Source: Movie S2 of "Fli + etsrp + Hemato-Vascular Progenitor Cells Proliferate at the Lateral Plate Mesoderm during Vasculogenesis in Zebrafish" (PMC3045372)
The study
The authors follow the precursor cells of the first blood vessels in zebrafish embryos, in the lateral plate mesoderm and later, and test what the Shh-VEGF-Notch-Hey2 signalling pathway does in them, using mRNA and morpholino injection, transgenic lines and chemical inhibitors.

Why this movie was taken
It is the knockdown half of a pair; Movie S1 shows an uninjected embryo. The embryo here was injected with a morpholino against gridlock (grl, also called hey2), a Notch target gene. It carries Tg(fli1a:EGFP), so cells with an active fli1a promoter, including vascular precursors (angioblasts), appear green. Single panel, live time-lapse on a fluorescence microscope. The caption gives one image every 10 min from 15 to 21 hours post fertilization, but the file has 97 frames, more than that interval would give, so the time per frame is uncertain. No clock or scale bar is visible in the first and last frames.

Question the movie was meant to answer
When grl is knocked down, how many EGFP-positive cells are there, where are they, and how do their positions and arrangement change over time?

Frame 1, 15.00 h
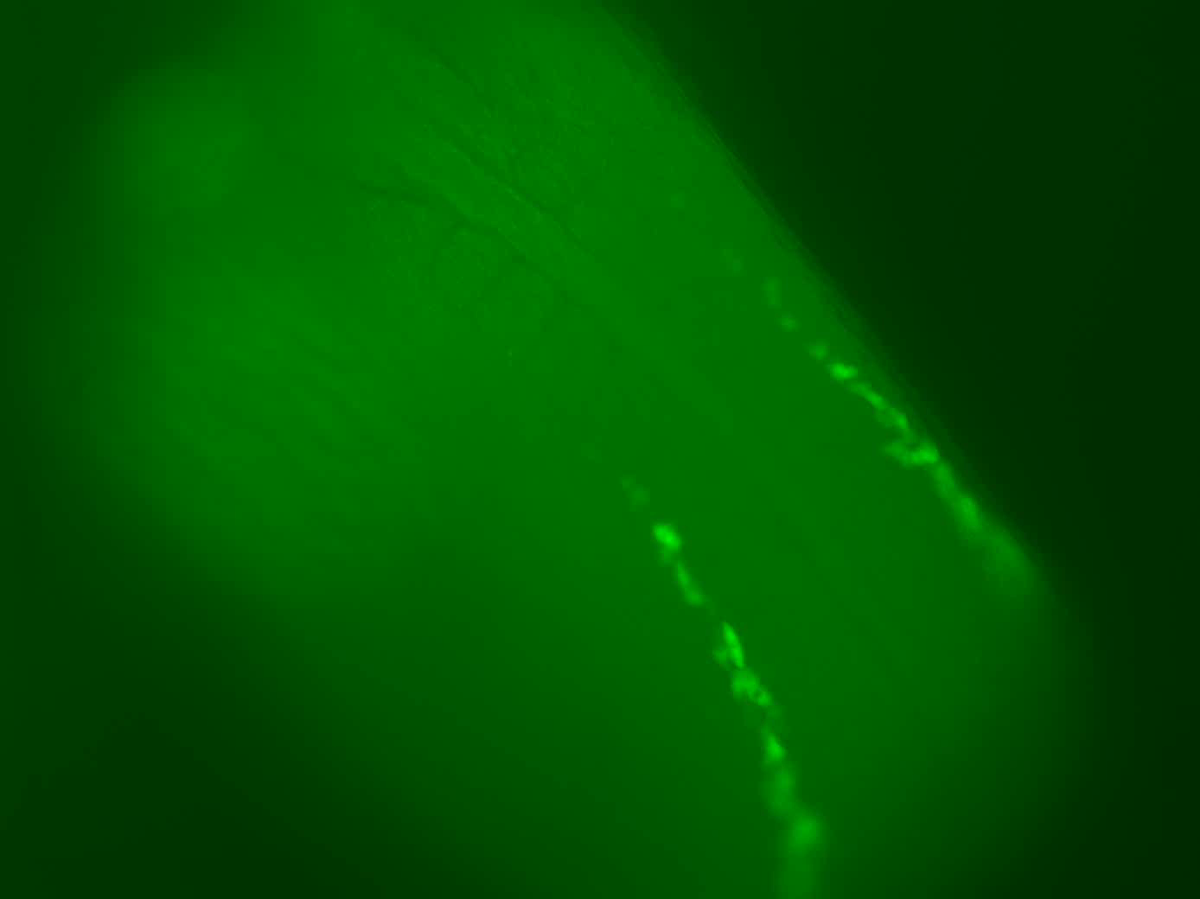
This is the vascular precursor system of a zebrafish embryo, before any vessel exists. Angioblasts arise as a stripe in the lateral plate mesoderm on each side of the body. In normal embryos, they migrate to the midline in a head-to-tail wave, entering a space that opens between notochord and endoderm (PMC8863375). Shh, VEGF and Notch act in turn in arterial fate, but migration itself continues when Shh or VEGF signalling is blocked and is guided mainly by Elabela (PMC4468421). Grl/Hey2 is usually drawn as a Notch target, yet zebrafish hey2 starts independently of Notch and is needed for notch receptor expression in the aorta (PMC8833884). Knocking down grl asks whether it also governs how many angioblasts form and whether they reach the midline on time.

At the start, the angioblasts are specified but still lateral: two separate EGFP-positive rows flank the axis, with no bright cells between them, so midline migration has not visibly begun. Each row is mostly one or two cells wide, with gaps, small clusters and some elongated cells; about two dozen cells or clumps can be resolved in all. The rows fade to scattered weak cells at one end, where fli1a expression is probably just beginning or is low; the other end blurs as the embryo curves out of focus, probably toward the tail. Without the uninjected embryo, sparseness cannot yet be attributed to grl loss.

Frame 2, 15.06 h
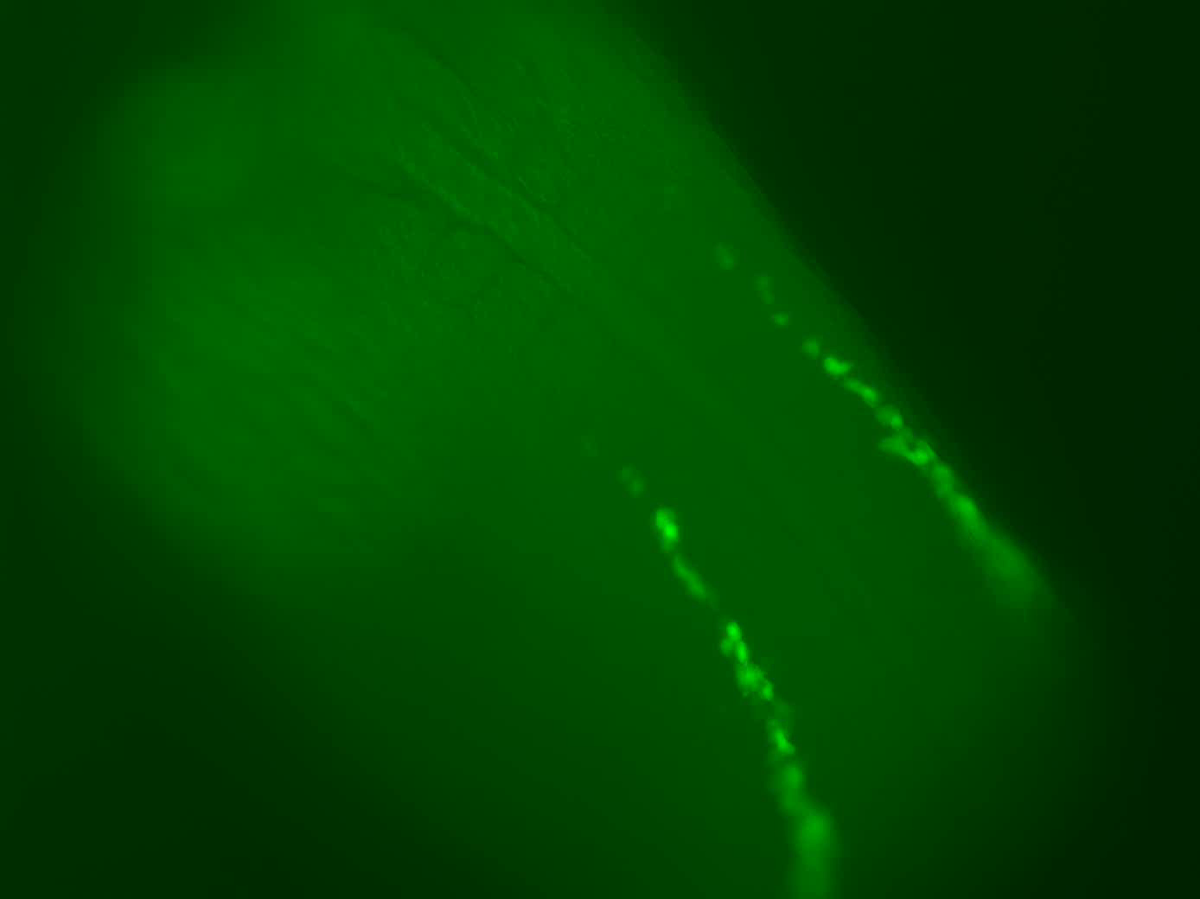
The lateral mesoderm is already converging and carrying the angioblasts with it. The two rows move toward each other by the same small step along their length, closing about 2-4% of the space between them, while the surface tissue over the axis stays nearly still; drift or tilt of the whole embryo would have moved both. The same clusters and gaps can be matched in the same order, and no EGFP-positive cell has left either row, so this is collective movement rather than individual migration.

The weakly expressing cells at the fading end of each row now stand out better, including one beyond the last clear cell of the row nearer the embryo's edge. These were already faintly present, and the background has dimmed, so this is not evidence of new angioblasts. Their EGFP may be accumulating as fli1a activity rises, but that needs a continued increase to confirm. Nothing here yet separates a grl effect from normal timing.

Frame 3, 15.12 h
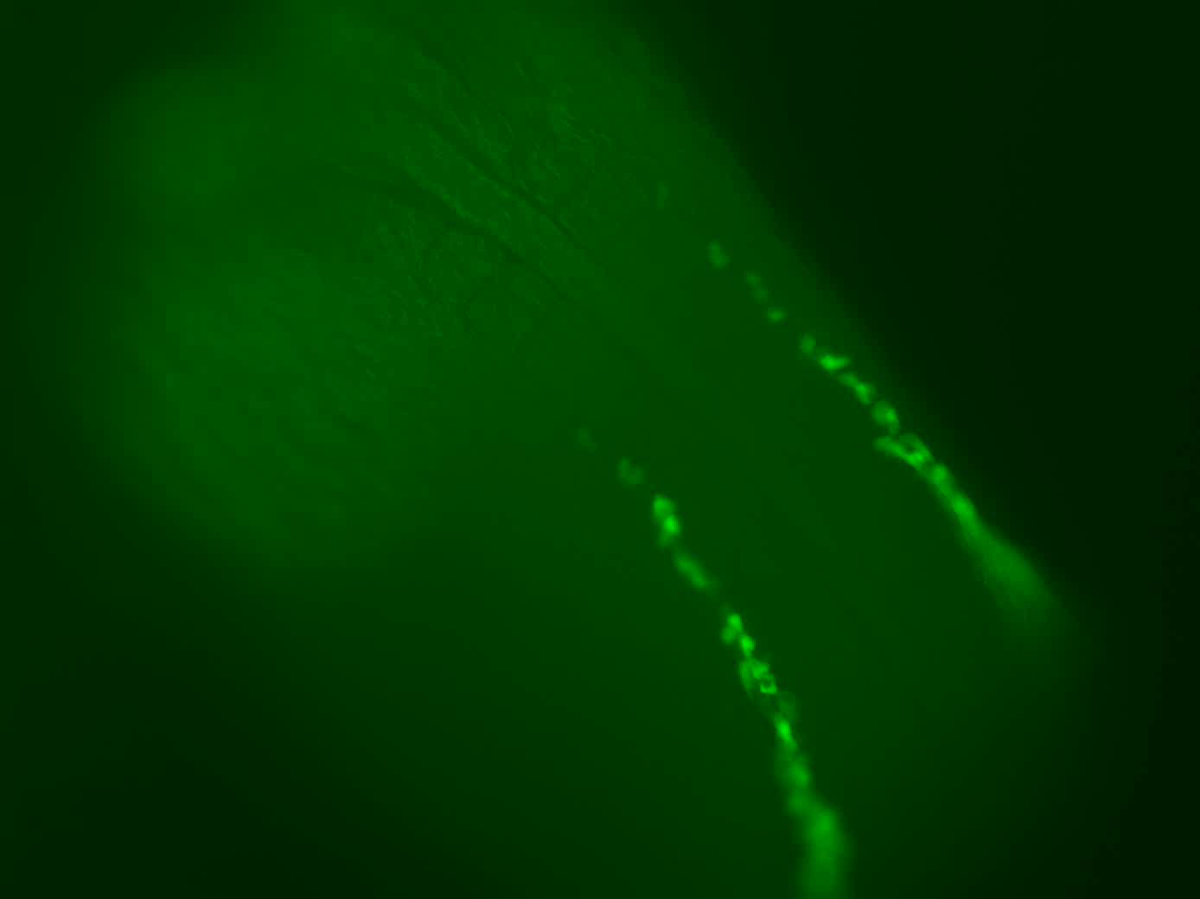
The angioblasts still travel as two cohesive lateral rows, and the rows again edge toward each other, each moving medially along its whole visible length. The row farther from the embryo's edge moves at least as much as the other, while the overlying surface tissue hardly shifts, so convergence of the lateral mesoderm is carrying the cells rather than drift or tilt of the embryo. The same clusters and gaps keep their order, and no cell has broken away.

In the row nearer the edge, one elongated angioblast points its free end toward the midline. It was already in this posture and has moved only about as far as its neighbours, so it may be polarised to migrate but is not yet doing so. Beyond the weak end of this row, a very faint spot is now easier to see. It was just detectable from the start and shifts medially in step with the row, so it is probably another weakly expressing cell rather than a new one. No grl effect can be read yet.

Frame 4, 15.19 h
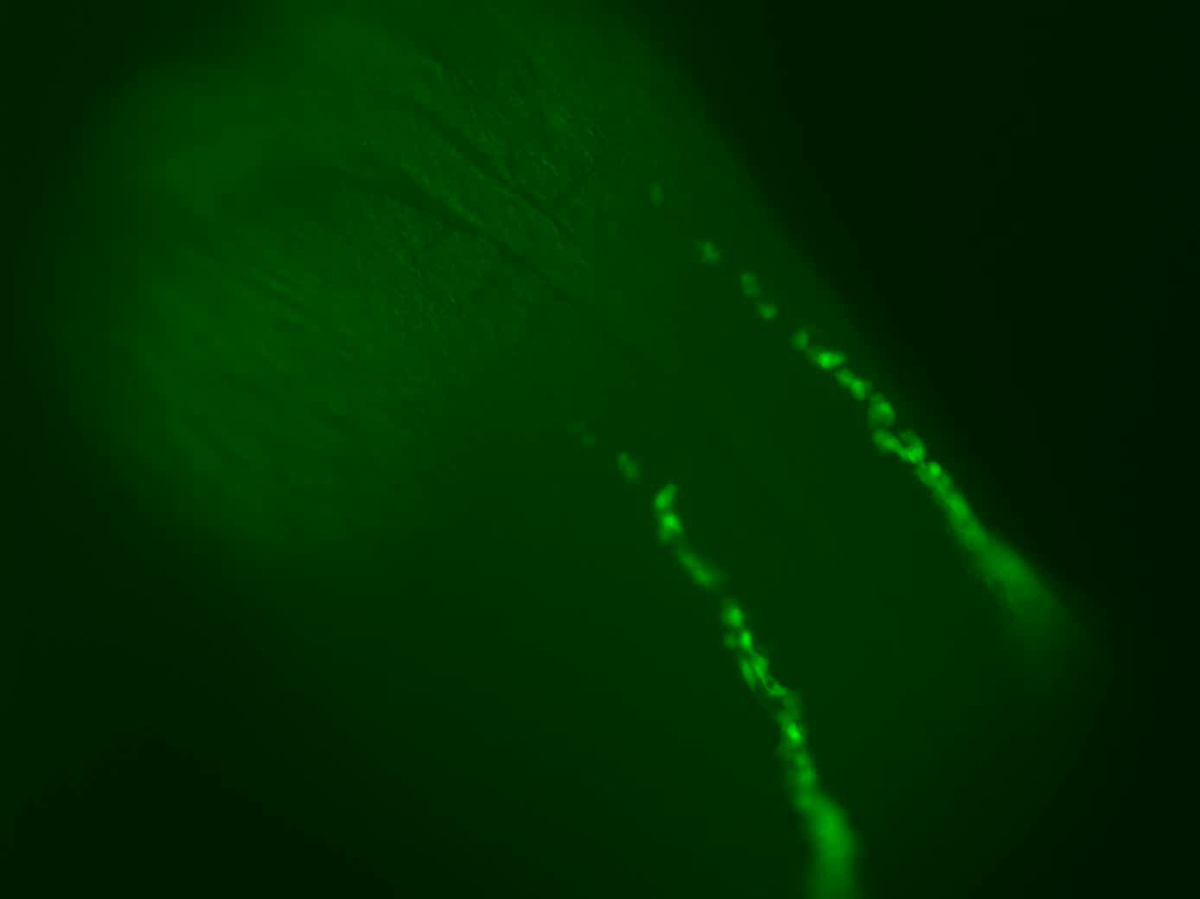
The angioblasts keep converging as two rows while changing shape and swapping contacts within them. Both rows again shift medially along their length, so the space between them is now about 8-10% narrower than at the start, as expected of lateral mesoderm converging as a sheet. In the row farther from the edge, a compact cluster loosens: a small cell already lying against its lateral side becomes separate, and another extends a thin process along the row, narrowing the gap to the next cells. Probably these are motile cells exploring neighbours, an early step toward a continuous cord.

One cell near that row's weak end now points a tip medially. The angioblast I thought might be polarised has instead rounded its free end without advancing, so such protrusions seem transient. The faint spot beyond the other row has about twice the contrast it had at the start, and a weak neighbour nearly four times, while a bright cell gains much less. Rising fli1a activity would explain this, though sharper focus could add to it. No cell has left for the midline.

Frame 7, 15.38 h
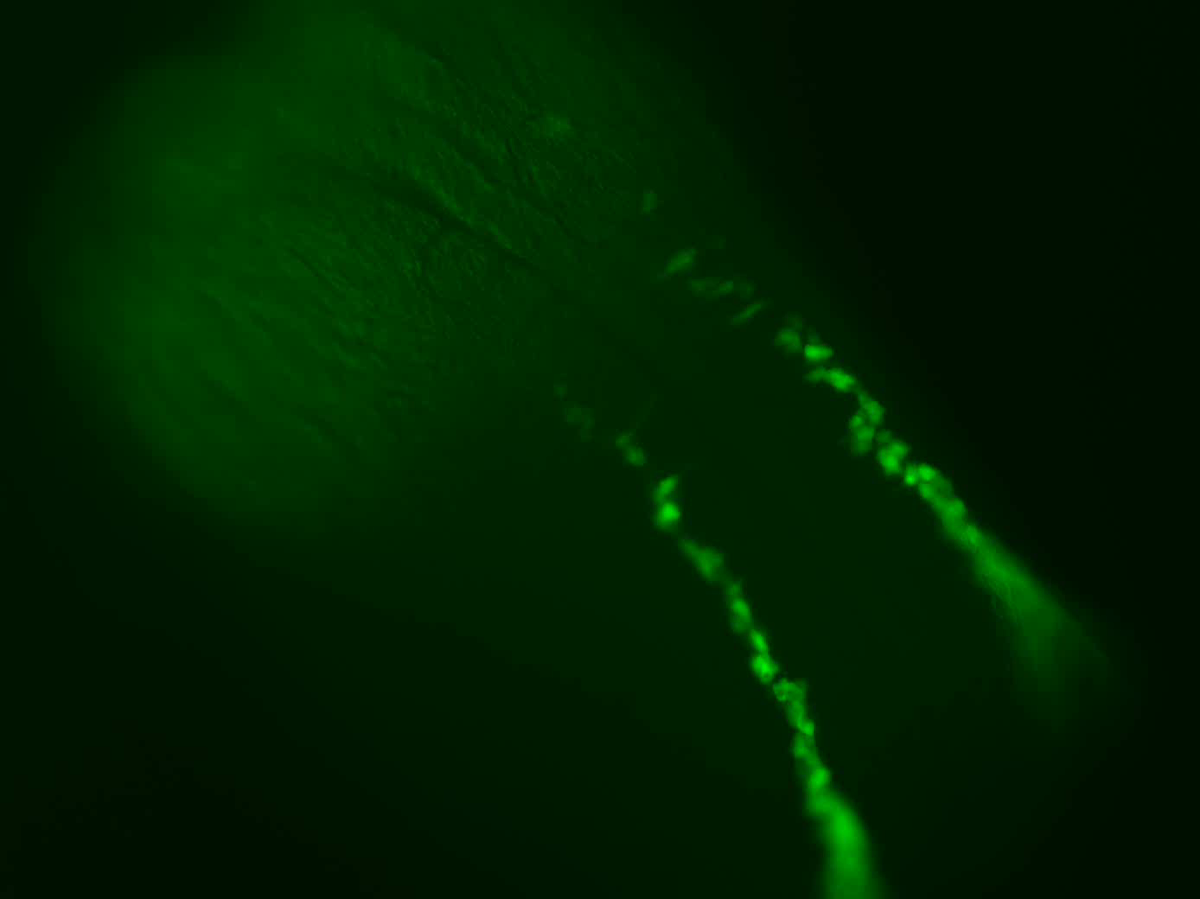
The angioblasts now start to move individually as well as with the converging mesoderm, most clearly at the weakly expressing end of the row nearer the embryo's edge. Three cells there change from compact spots into spindles with their long axes tilted toward the midline, and they advance farther than the fainter cell beyond them. Most of the elongation comes late in the interval. Differential movement with polarisation is hard to explain by drift or tilt, so this is probably the onset of active medial migration, though no cell has reached the midline.

Farther along the same row, angioblasts bulge medially as a clump two cells wide. The opposite row instead narrows toward single file; its separated lateral cell can no longer be picked out and has probably rejoined, so that loosening was transient. Fine processes appear medially near this row's weak end, probably exploratory filopodia. Migration has therefore begun despite the grl morpholino; whether it is delayed needs the control.

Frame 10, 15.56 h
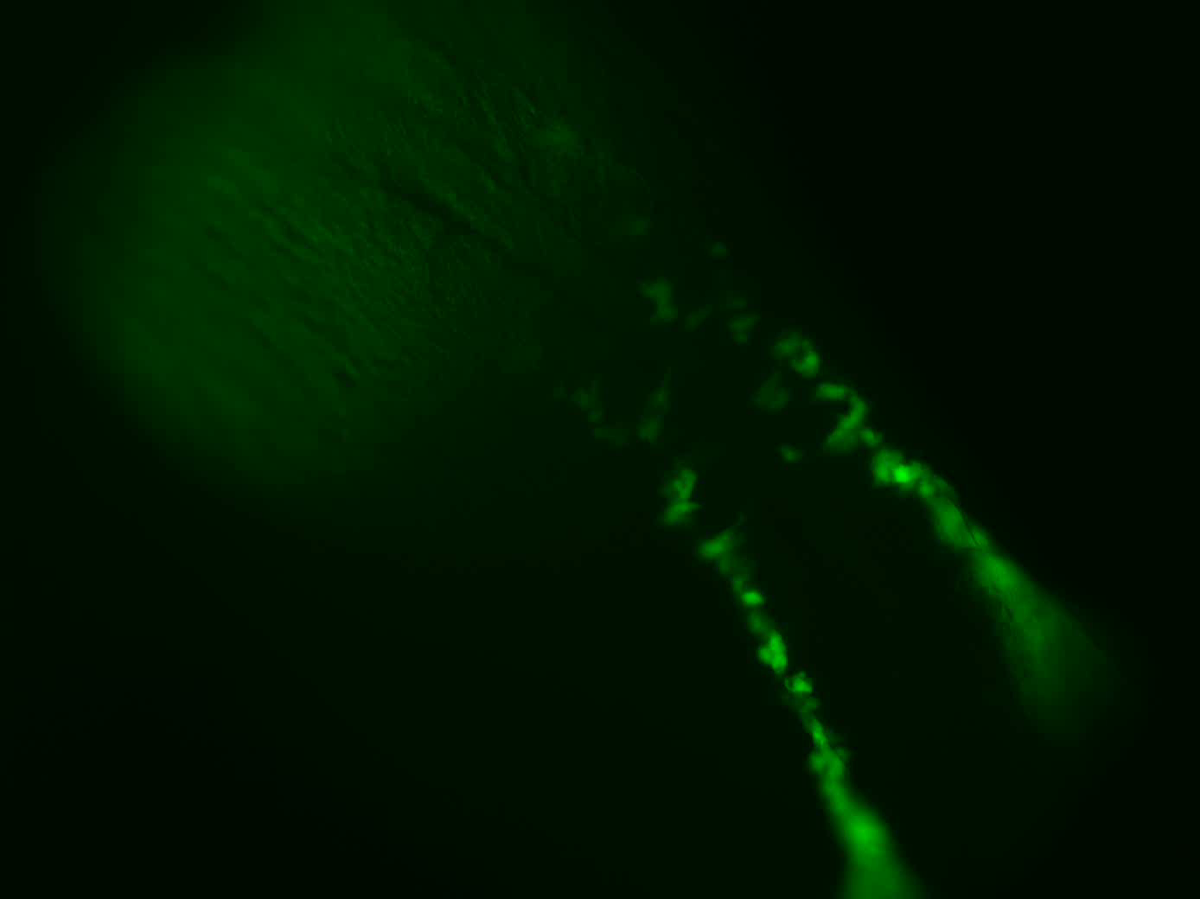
Angioblasts now begin to leave the lateral rows as individuals, which confirms that active medial migration has started. On the midline side of the row nearer the embryo's edge, two weak cells appear midway through the interval; the smaller then moves farther medially, leaving a clear gap behind it. They probably detached from the clump that had bulged medially, but they could be deeper cells coming into focus or cells whose EGFP has just become detectable.

At that row's weak end, the leading cells keep advancing while the faint outer cell barely moves. Their spindle shapes become irregular, as expected if protrusions repeatedly extend and retract. Opposite, angioblasts elongate toward the midline and one extends a thin process, narrowing the gap between rows at this end. The brighter, more blurred stretches still converge as cohesive cords.

Migration is thus staggered along the axis. The grl-depleted angioblasts can polarise and detach, but whether they are too few or late remains unknown.

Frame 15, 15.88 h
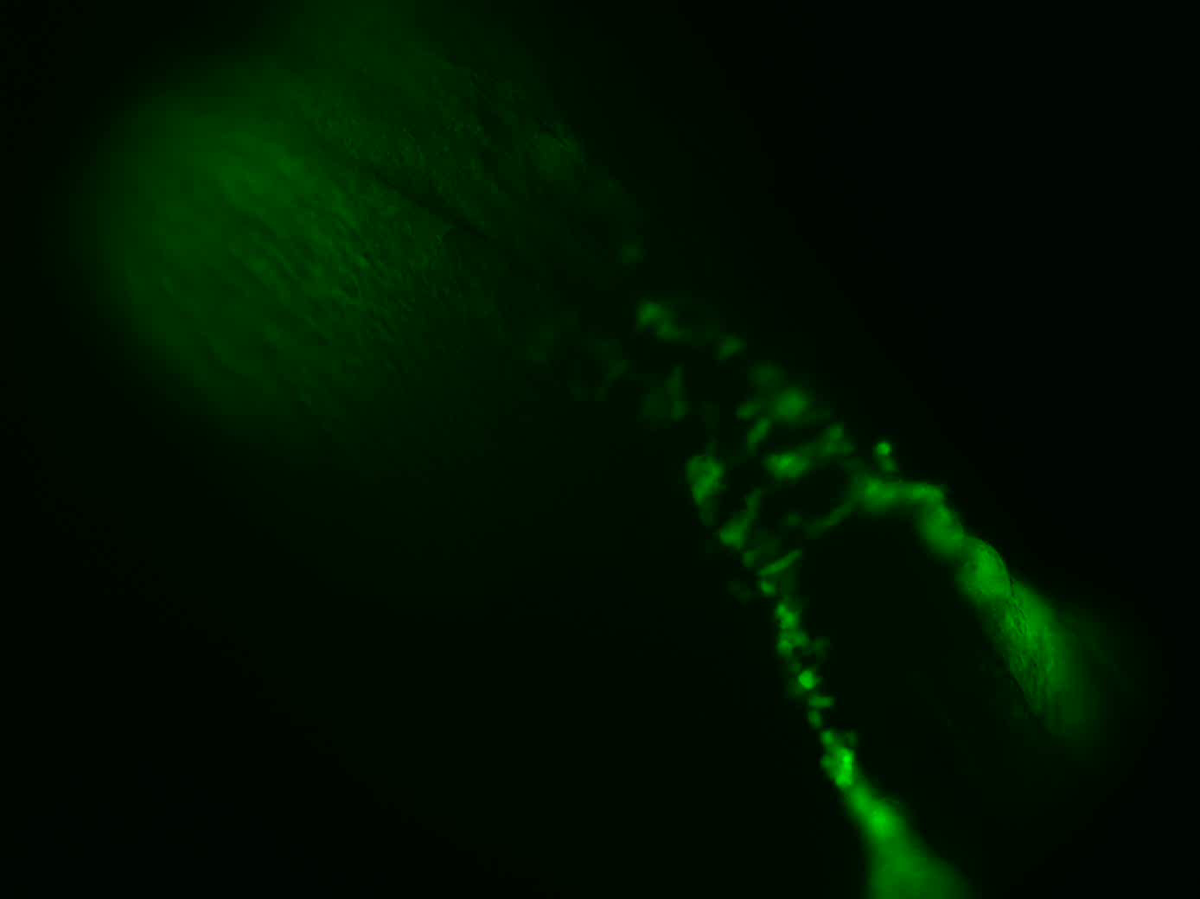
Angioblasts are now migrating medially in numbers, and near the weakly expressing end they cross much of the space between the rows. From the row nearer the embryo's edge, cells stretch into a curved chain, briefly enclose a ring-shaped gap, then separate into several short oblique groups. Farther along, a slender strand lengthens from the same row toward spindle-shaped cells beside the opposite row. Such rapid contact changes fit motile cells exploring one another, probably while following midline cues; this is not yet a vessel or lumen.

The gap the earlier detached cell left has filled, so its isolation was brief. Both brighter cords remain apart beyond this zone, leaving a V-shaped boundary consistent with migration spreading along the axis toward the tail.

Two small round bodies appear lateral to the edge row and persist, perhaps rounded, dividing or dying cells. Grl-depleted angioblasts clearly can migrate medially; crowding at this meeting zone does not show that their number has risen.

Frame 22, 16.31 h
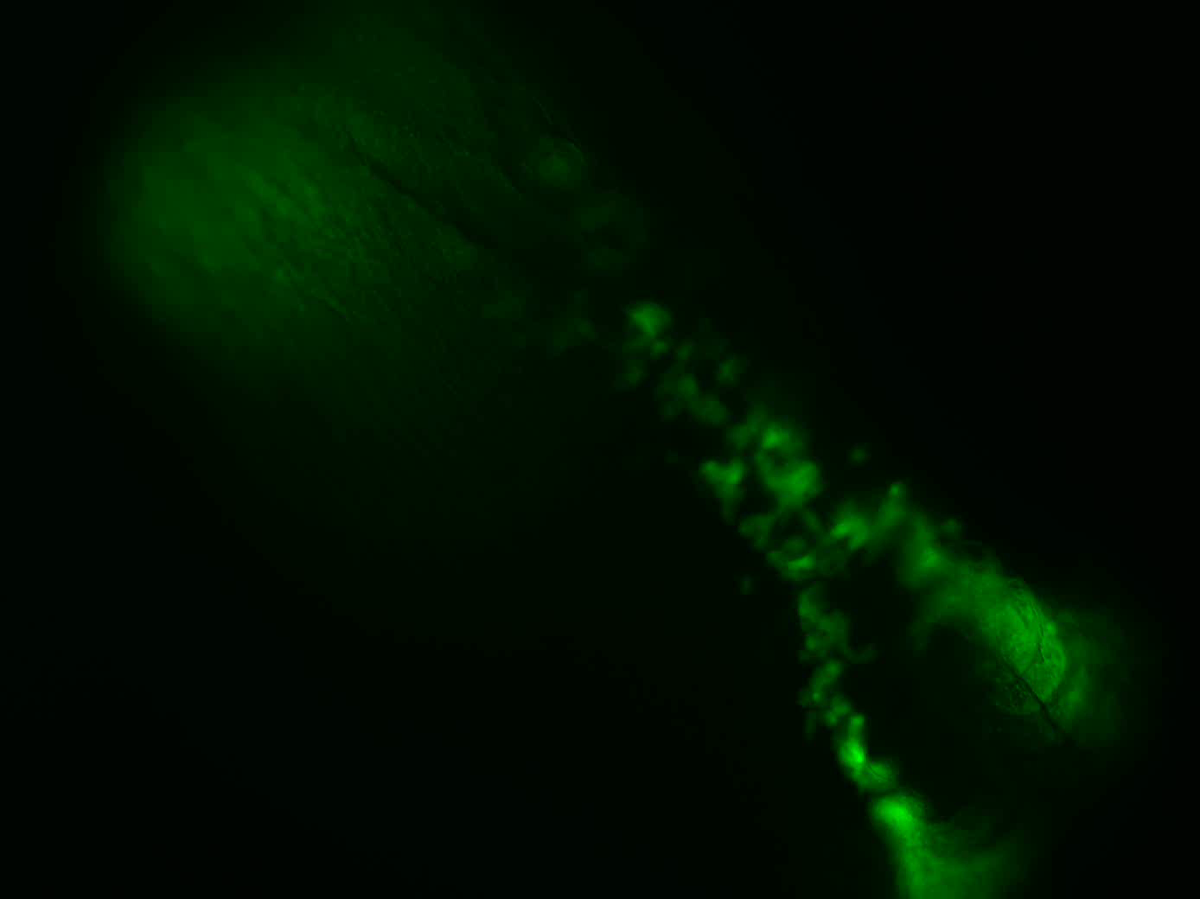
Angioblasts from the two sides are now consolidating into a shared midline population. In the meeting zone the spindle-shaped cells shorten and crowd into a loose network, so migration is probably giving way to cell-cell contact and aggregation there. The slender strand from the edge row reaches the opposite cells by about 16.0 h and then thickens into a multicellular bridge, so it was a path for several cells rather than a transient protrusion.

Beyond it, the opposite row loosens from near single file to two or three cells wide, and one cell puts out a medial process late. Diffuse fluorescence then spreads medially from both bright cords, perhaps more angioblasts leaving, though defocus limits this. Beside the edge row, only one of the two round bodies remains clear after about 16.0 h, and it dims to less than half its contrast; its partner has merged with it, left focus or been lost. Late in the interval a second rounded knob rises from the outer face of the same row, still joined to it, so cells or fragments are also leaving laterally.

Grl depletion has not prevented midline assembly; its extent and timing still need the control.

